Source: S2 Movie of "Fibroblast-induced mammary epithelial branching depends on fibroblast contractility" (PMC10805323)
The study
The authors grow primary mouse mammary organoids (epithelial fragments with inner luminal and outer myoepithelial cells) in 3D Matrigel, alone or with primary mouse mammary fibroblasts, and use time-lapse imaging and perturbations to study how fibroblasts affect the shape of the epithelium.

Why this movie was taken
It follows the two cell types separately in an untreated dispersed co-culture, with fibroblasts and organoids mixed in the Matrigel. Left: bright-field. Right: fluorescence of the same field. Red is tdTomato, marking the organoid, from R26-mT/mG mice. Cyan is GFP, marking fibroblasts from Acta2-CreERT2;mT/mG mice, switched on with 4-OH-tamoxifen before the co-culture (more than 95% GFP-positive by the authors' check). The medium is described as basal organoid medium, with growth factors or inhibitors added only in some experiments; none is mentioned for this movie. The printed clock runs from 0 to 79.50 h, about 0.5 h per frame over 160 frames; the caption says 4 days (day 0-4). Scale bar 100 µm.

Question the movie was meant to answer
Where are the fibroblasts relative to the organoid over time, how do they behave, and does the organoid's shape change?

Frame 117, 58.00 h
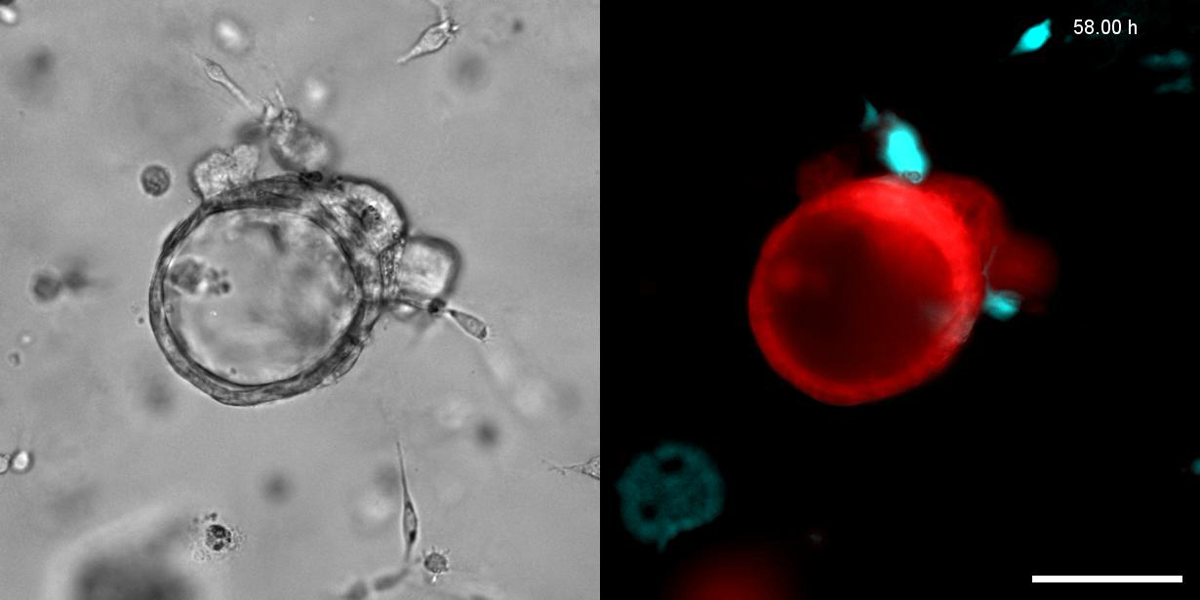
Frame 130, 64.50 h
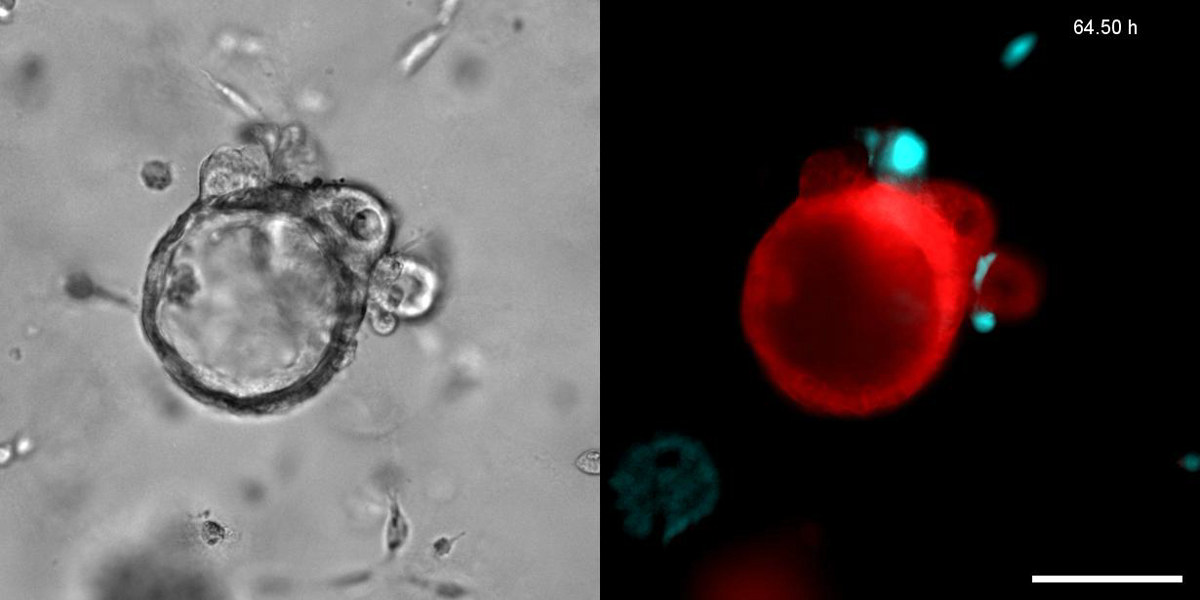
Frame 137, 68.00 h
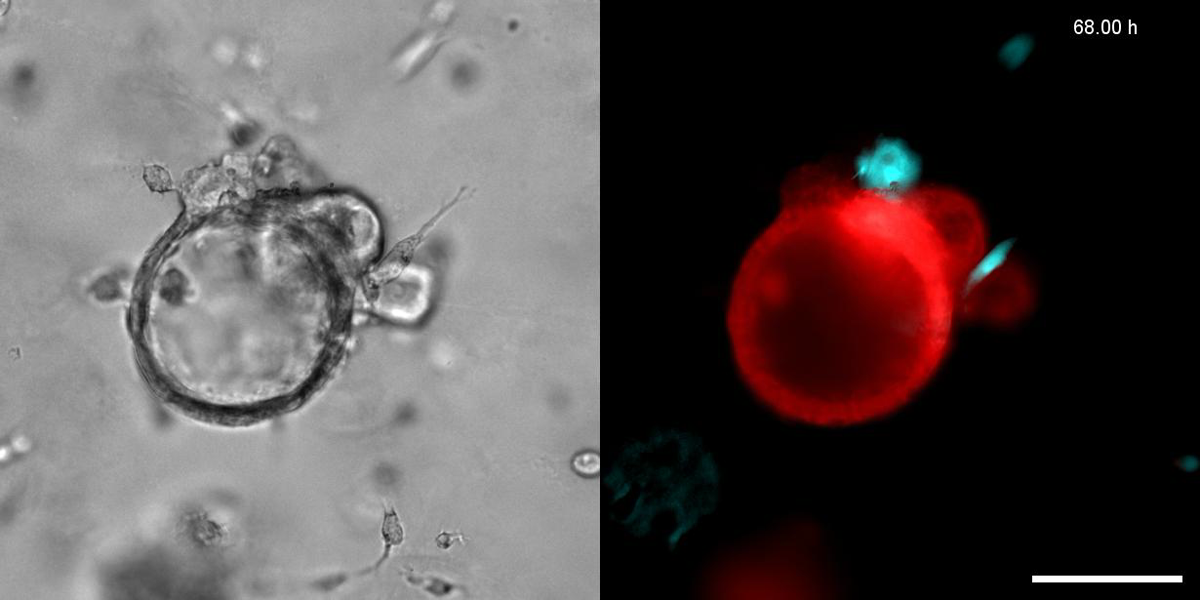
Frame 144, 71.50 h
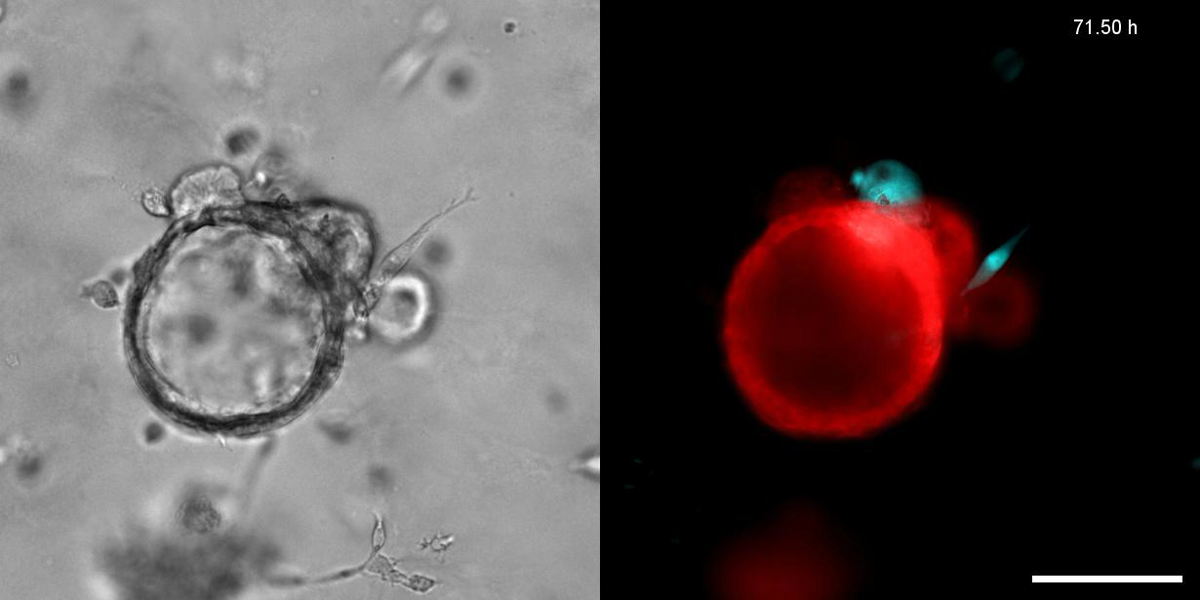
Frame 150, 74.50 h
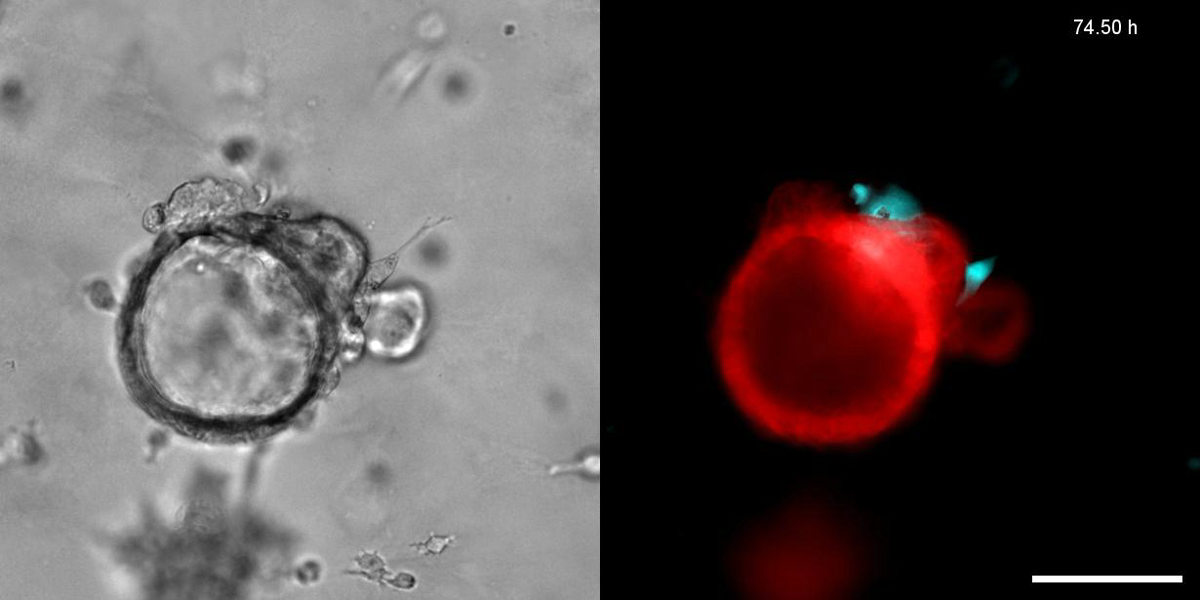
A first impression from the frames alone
The cyst and a neighbouring tdTomato-positive mass converge, with the gel partly carried along. Seen: from 58 h the cyst moves steadily toward the mass without clear growth. Debris behind the cyst moves the same way but less. The blurred tdTomato signal of the mass also shifts further into the field and comes to lie beneath the cyst, so the approach looks mutual. A strand spans the gap late in the movie. Known: contractile fibroblasts compact matrix between aggregates and can produce long-range tension. Inference: stromal cells attached to both bodies contract the gel between them, so one organoid's shape may depend on its neighbours as well as on its own fibroblasts. Stage drift alone does not explain unequal motion of cyst and debris. Part of the mass lies outside the field, so its own displacement is uncertain.

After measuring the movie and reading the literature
A cyst and its neighbour draw closer
In one movie, a hollow mammary organoid and a spiky red clump come about 70 micrometres closer over 21 hours while the gel around them moves unevenly; whether cells pull them together was not tested, and the approach did not repeat in the one comparison pair that could be measured.

What is missing comes first. No bead, cutting or fibroblast-free paired test exists, so the cause is untested. The comparison movies do not support the simple prediction: convergent gel flow appeared in 1 of 5 usable panels, and that was the Myh9-knockout panel. Its organoid-stellate pair did not approach, 273 to 277 px. Knockout cultures also contain untransduced fibroblasts (S9 Fig), so they do not exclude MYH9.

What is seen, in one pair in one movie, is solid. After a whole-field jump between frames 116 and 117, the cyst moves about 48 µm down and left while its radius stays at 95-99 px. The red mass moves about 63 µm to the right and further into view. Along the line joining them, each moves about 66 px toward the other. The vertical part is biased until about frame 140 because the frame edge cuts the mass.

The motion is not a simple mutual pull. The mass moves 74 px sideways and ends on the other side of the cyst's midline. The gel moves unevenly: 25-40 px with the cyst above and upper left, almost nothing at mid-left and mid-right, slightly up at lower right. With the cyst, mass and attached cells excluded, the flow still converges, but only along the vertical axis. Rigid stage drift cannot do this; settling or shear of the gel could.

Contraction of the gel by attached stromal cells remains my best explanation at about 55%. A strand joins the two bodies and a cell chain reaches the mass, and the one fibroblast-free panel drifted almost rigidly. But the approach was already under way before the strand was visible, so the strand did not start it. The mass is star-shaped; a similar body in S5 develops from a grainy elongated fragment. It may be a carried-over tissue fragment rather than an epithelial organoid. That is inference without a marker. An effect on organoid shape was not tested.

Fig 3A shows the mass without comment. Fig 4, S5 Fig and S9 Fig plot branching, signalling and fibroblast contact, not gel motion. Methods exclude fused organoids. Stromal contraction merging epithelial structures in Matrigel is described for lung, and matrix-borne forces drawing cells together for endothelium. What remains is one measured mammary instance of a familiar kind, with its cause open.

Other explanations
(1) Stage drift: real at 116/117, but cannot move cyst and mass in opposite directions; sole cause <3%.
(2) Passive gel settling, shear, drop deformation or detachment: fits one-axis convergence and the large sideways motions, and the one-axis flow in S5 KO; about 30%.
(3) Growth, sprouting, z-motion or refocus of the mass: likely contributes to its upward edge and sharpening; does not move the cyst; sole cause about 5%.
(4) Active crawling of either body: debris moves with the cyst, against cyst crawling; about 7%.
(5) Cyst growth shifting its centroid: rejected, radius 95 to 99 px.

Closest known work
Nearest opened: PMC8450245 (keyword passages): lung epithelial cells and fibroblasts in Matrigel form rods between spheres, tubules merge in soft but not stiffer gel, collapse ascribed to contractile cells. Same: stroma, Matrigel, epithelial structures coming together. Different: lung, and no tracked gel flow in the passages read. PMC10797481 (opened at passages): endothelial forces displace matrix up to about 250 µm and neighbours migrate toward each other; synthetic fibres, single cells. Abstract only: PMC6478854 and PMC11069407, PMC3972096, PMC8115695. Left as new: one measured mammary cyst-stellate mass approach with uneven gel motion, cause unknown.

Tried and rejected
My first reading that S5 KO repeats the organoid-stellate approach: rejected, distance unchanged. MYH9-independence: withdrawn, KO cultures are mosaic. First divergence fit included cells on the cyst and mass; redone without them, weaker but still excluding zero, and along y only. Red-channel cyst centroid: biased by out-of-focus buds, replaced by wall circle fit. First multi-movie tracking returned nothing, rerun in parts. Pre-117 window uninformative. Strand as trigger: not supported. Mass y before about frame 140 not measurable.

